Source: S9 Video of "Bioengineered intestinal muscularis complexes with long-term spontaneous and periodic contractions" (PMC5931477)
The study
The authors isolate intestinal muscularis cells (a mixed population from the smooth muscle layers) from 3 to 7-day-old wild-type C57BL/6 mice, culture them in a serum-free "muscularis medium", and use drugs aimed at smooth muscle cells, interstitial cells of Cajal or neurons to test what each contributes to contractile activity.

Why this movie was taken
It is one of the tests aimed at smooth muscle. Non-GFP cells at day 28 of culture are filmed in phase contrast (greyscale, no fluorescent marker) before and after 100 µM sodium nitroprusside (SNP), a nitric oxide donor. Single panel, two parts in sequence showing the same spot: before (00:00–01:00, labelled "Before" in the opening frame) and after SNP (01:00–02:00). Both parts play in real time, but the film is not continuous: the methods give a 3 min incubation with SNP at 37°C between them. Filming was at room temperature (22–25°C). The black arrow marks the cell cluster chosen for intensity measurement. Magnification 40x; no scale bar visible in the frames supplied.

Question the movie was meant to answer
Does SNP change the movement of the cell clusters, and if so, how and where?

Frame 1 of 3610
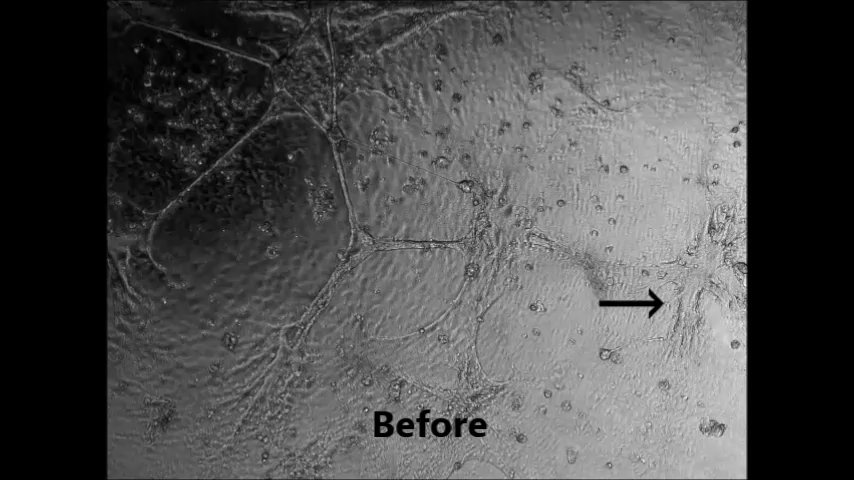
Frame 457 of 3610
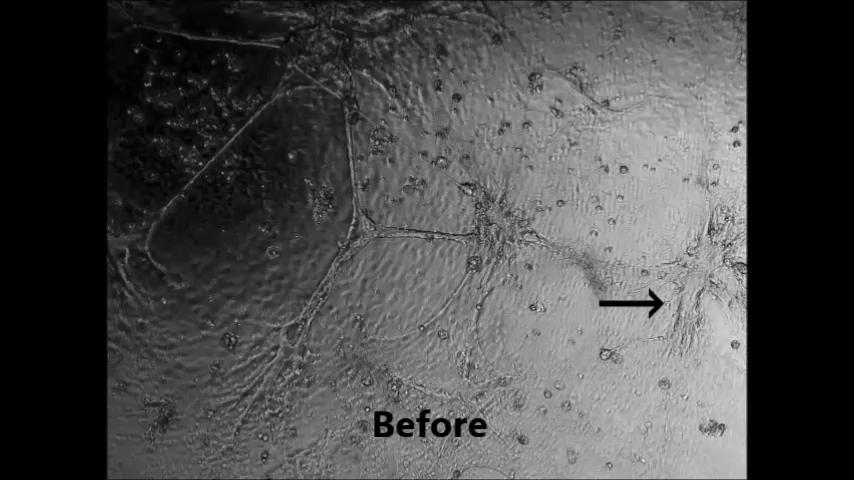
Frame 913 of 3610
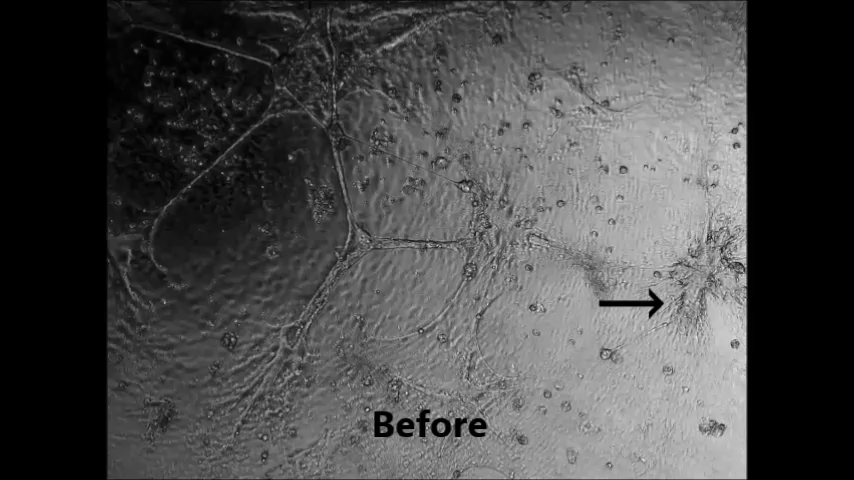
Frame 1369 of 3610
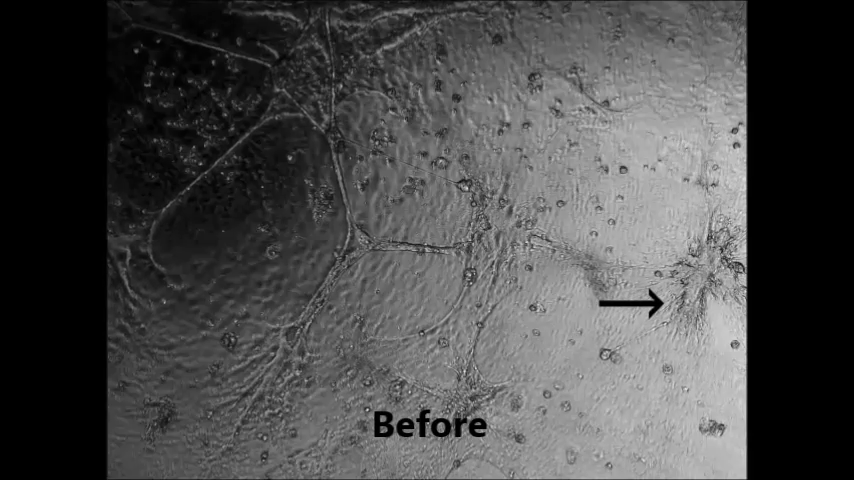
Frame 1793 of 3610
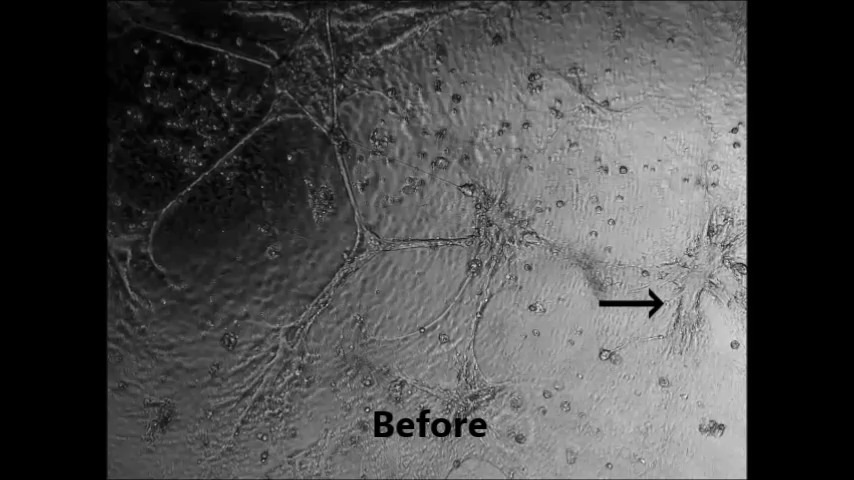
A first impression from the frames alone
A cell with no visible tether is pulled toward the arrowed cluster on every sampled beat, while the cell with a visible strand stays put. In the close-ups this rounded cell lies nearer the cluster whenever the cluster is compact (104, 413, 825, 913, 1134, 1369, 1444). It is back at the same resting place when the cluster is open (1, 457, 722, 928, 1031, 1238, 1753, 1793). By eye the excursion is about one cell diameter. The strand-bearing rounded cell and the clump at the field corner do not move visibly. This corrects the earlier note that rounded cells on the surrounding layer stay put. The exact return implies an elastic link, such as a low-contrast cell process, matrix, or a contracting patch of the flat layer. If so, contractile force spreads beyond the visible cords and unevenly, and the visible strand may end on a much stiffer anchor. The nature of the link is a guess.

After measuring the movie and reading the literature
Beating gut-muscle cluster drags the layer around it
A rounded cell beside a beating clump of gut muscle moves about one cell-width on every beat, and the thin layer around it moves the same way and springs back, so the cell is most likely riding on that layer rather than being pulled by its own hidden tether.

What these films cannot show comes first: what the flat layer is made of, whether it is dragged or contracts by itself, and how stiff anything is.

The cell's motion is real. On 23 of 23 baseline beats the rounded cell below the arrowed cluster moves 16.3 +/- 0.8 px toward it, then returns to within about 0.2 px of its resting place on average. It follows the cluster's darkening with r = 0.94. Its image keeps the same profile, and a clump and another rounded cell nearby are still, so focus, drift and loose debris do not explain it. After SNP, 0 of 117 tracked objects move 3 px or more, while the authors' water vehicle leaves contractions going (S2 Fig).

The meaning is plainer than first proposed. The cell is not alone: smaller bodies near it move in step by 10, 7, 2.6 and 1 px, and the grain of the apparently empty layer moves as well. In a ring test using every rest-to-peak pair, 14 of 14 reliable patches around the cell moved at least 5 px toward the cluster. Around the strand-bearing cell, the right-hand cell and the clump, 0 of 34, 0 of 21 and 0 of 36 did. Movement fades from 15.6 px at the cell to about 9.5, then about 5.7, then near zero at y 456, and to under 1 px by x 700 to the right. The likeliest account is a cell riding on a layer that is pulled and recoils. The first reader named layer or matrix among the possible links, so that part is supported. A private process is not needed, but it is not excluded: 22 of the 36 patches were unreliable, including all those directly between cell and cluster.

The strand-bearing cell is still because its surroundings are still. Its strand is pulled straight: the chord goes from 58.0 to 66.9 px each beat while the body shifts about 1 px. A firm anchor fits this, but stiffness was not measured and the tip tracking was weak.

Similar co-motion appears in S10 (20 of 25 movers) and both S14 fields (19 of 25, 16 of 25), but in only 1 of 9 other movers in S9. It is common, not a rule. The mobile-versus-strand contrast is a single case.

The paper plots only cluster intensity for this film, yet reports the principle elsewhere: epithelium stretched along a stress gradient (Fig 7G-H) and displacement vectors around human clusters (Fig 8B). PMC8206791 maps muscle-driven displacement of the enteric network in embryonic gut. What is new is one local map, so the interest is modest.

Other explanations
(a) Private thin process linking cell and cluster: about 6%. For: the direct strip between them is unresolved, and a fine process could be invisible. Against: patches beside and beyond the cell move too, 14 of 14 reliable, as do separate objects.
(b) Active contraction of the layer patch as main cause: about 5%; it could contribute. For: contractile smooth muscle is present in these cultures. Against: displacement fades to still ground away from the cluster. Not excluded: sampling is 0.23 s and there is no calcium signal in this film.
(c) Fluid-driven floating object: under 1%. Against: return to rest after 23 beats, neighbours differ and two are still, low-contrast layer texture moves.
(d) Focus or image shift: under 1%. Against: same profile at rest and peak.
(e) Drift or stage motion: excluded by the still clump and right-hand cell.

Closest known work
Nearest: PMC5931477, the source itself (opened). Same: objects lying on contracting muscularis cultures are displaced along a gradient set by distance and position. Differs: epithelial clusters and human cultures, not a stray rounded cell in S9. Left as new: only the local S9 map and the mobile versus strand-cell contrast.
PMC8206791 (opened): smooth muscle contractions displace and strain the enteric network in embryonic gut, by PIV. Differs: whole embryonic gut.
PMC6131399 (opened): gut muscle cultures contract whole scaffolds; no neighbour map in the passages read.
PMC4632504 (opened): fibroblast-cardiomyocyte mechanical coupling; no displacement map in the passages read.
PMC7511828, PMC6895104 (openings only): motion fields of beating cardiomyocyte sheets.

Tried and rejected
Wide-search blob tracking in other movies gave false matches near cords (amplitudes to 48 px, ring slopes near 0) and was replaced by continuity tracking; the mobile cell's ring slope of 0.69, r 0.96 in 6 patches came from that looser run and is now superseded by the ring test with null sites. One strict run returned no output. A texture test of whether the still right-hand area is bare plastic was inconclusive because a rounded cell dominated the value. Co-motion is not universal: movers with r>0.8 were 4/9 (S9), 17/25 (S10), 18/25 and 11/25 (S14); at most 140 random blobs and 25 movers were scored per field.

